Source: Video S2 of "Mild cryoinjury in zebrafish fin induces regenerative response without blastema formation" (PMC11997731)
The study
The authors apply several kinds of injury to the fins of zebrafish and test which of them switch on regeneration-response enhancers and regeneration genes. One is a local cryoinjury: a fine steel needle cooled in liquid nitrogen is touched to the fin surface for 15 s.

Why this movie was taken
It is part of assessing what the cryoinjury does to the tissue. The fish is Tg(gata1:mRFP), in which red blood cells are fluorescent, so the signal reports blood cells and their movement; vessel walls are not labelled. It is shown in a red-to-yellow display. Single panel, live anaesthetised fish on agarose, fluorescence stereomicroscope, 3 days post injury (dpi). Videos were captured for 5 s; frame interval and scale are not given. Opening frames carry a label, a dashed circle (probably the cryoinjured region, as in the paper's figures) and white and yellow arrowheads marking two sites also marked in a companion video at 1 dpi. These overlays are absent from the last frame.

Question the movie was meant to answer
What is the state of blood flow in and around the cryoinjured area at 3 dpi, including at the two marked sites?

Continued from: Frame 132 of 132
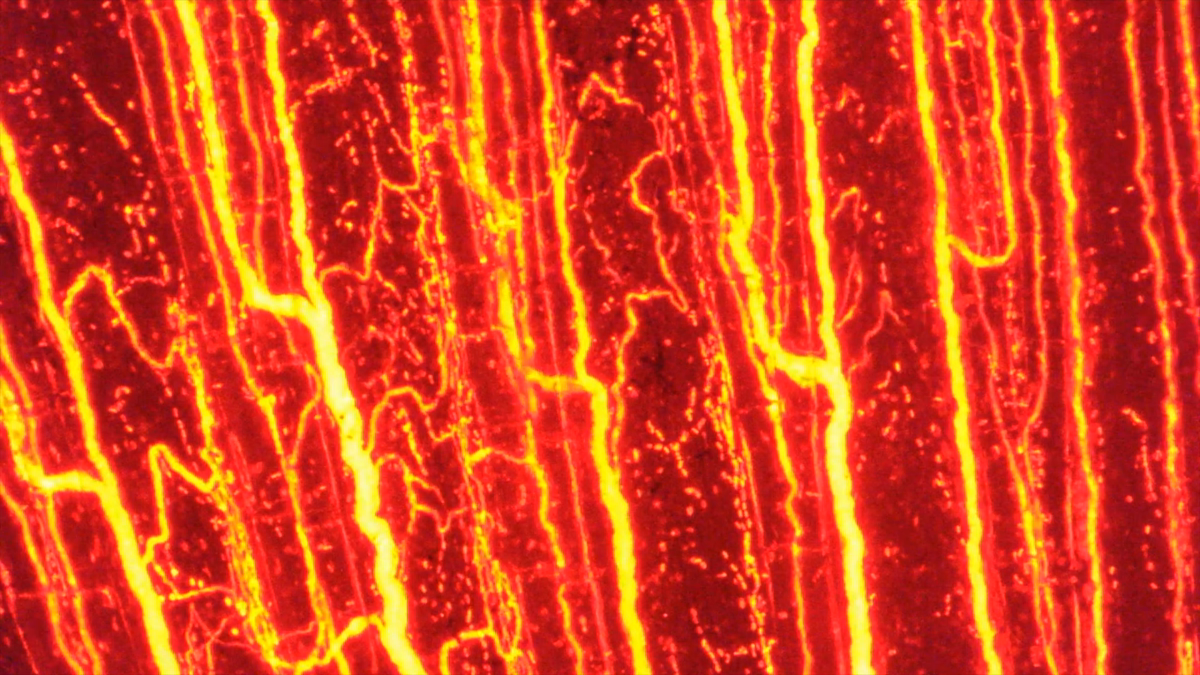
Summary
Red cells trace the fin's circulation: broad trunks along the rays, short bridges joining them, and winding capillaries in the soft tissue between rays. Times assume that 132 frames span 5 s. The trunks and bridges in the presumed injury circle stay filled throughout, without pooling, and faint dense and sparse stretches drift along the marked ones toward the fin base, as in veins. Sparse stretches cross the bridge from the yellow-arrowhead side to the white-arrowhead trunk (clearest in frames 11–27, 81–104 and 111–126).

Inside the circle, single cells file baseward throughout the movie in a capillary beside the white arrowhead's ray, and a row moves toward the large trunk at the opposite edge from about frame 25. Just outside, trains of cells separated by plasma cross the arched capillary, always from the neighbouring ray toward the trunk at the circle's edge. Alongside that trunk, a row still for about 4.4 s starts moving near frame 117. In the outermost visible ray, a cell-poor gap runs tipward in frames 110–130, after a fainter one in 97–109, several times faster than the drift in the marked trunk. Most scattered cells never travel.

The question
The movie answers it: at 3 dpi blood flows in and around the injured area, including at both marked sites. Blood descends past the yellow arrowhead, crosses the bridge and continues down the white-arrowhead trunk with no visible blockage. The evidence is the travelling sparse stretches; single cells cannot be followed in these crowded columns, so their true speed is unknown and may exceed the visible drift.

The companion movie at 1 dpi labels the white site as congested and the yellow site as having reduced flow. There the white-marked column does not move, although a capillary outside the circle does, and sampled soft tissue inside the circle holds about four times as many scattered cells per area as outside. At 3 dpi the white-marked column is continuous and moving, and the excess is less than twofold. Matching vessel landmarks suggest the same fin, so flow has probably recovered and most extra cells have cleared, but one fin cannot show how general this is. Plasma-only vessels would be missed.

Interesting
1. Red-cell supply to the arched capillary is intermittent but keeps one direction. Uneven sharing of cells at branches could explain it, since some cells leave by a side branch at the low bend; varying driving pressure is another possibility. I am confident of the direction, but unsure of any link to injury, since a distant vessel also shows plasma gaps. High-speed imaging with a plasma tracer and heartbeat recording, in injured and uninjured fins, would test this.

2. Most scattered cells stay still for the whole movie, inside and outside the circle. The row that restarts near frame 117 shows that at least some still cells are stalled in vessels; others may have leaked. An endothelial reporter such as kdrl:GFP and an injected dextran would separate these, with uninjured fins as controls.

3. An irregular knot of red cells persists along the ray leading to the yellow-arrowhead site, inside the circle, while the columns above and below it keep drifting baseward. It could be vessels crossing, a local dilation or trapped blood beside the stream. My confidence is low. Confocal imaging of vessel walls in the same fish before injury and at 1 and 3 dpi would decide.

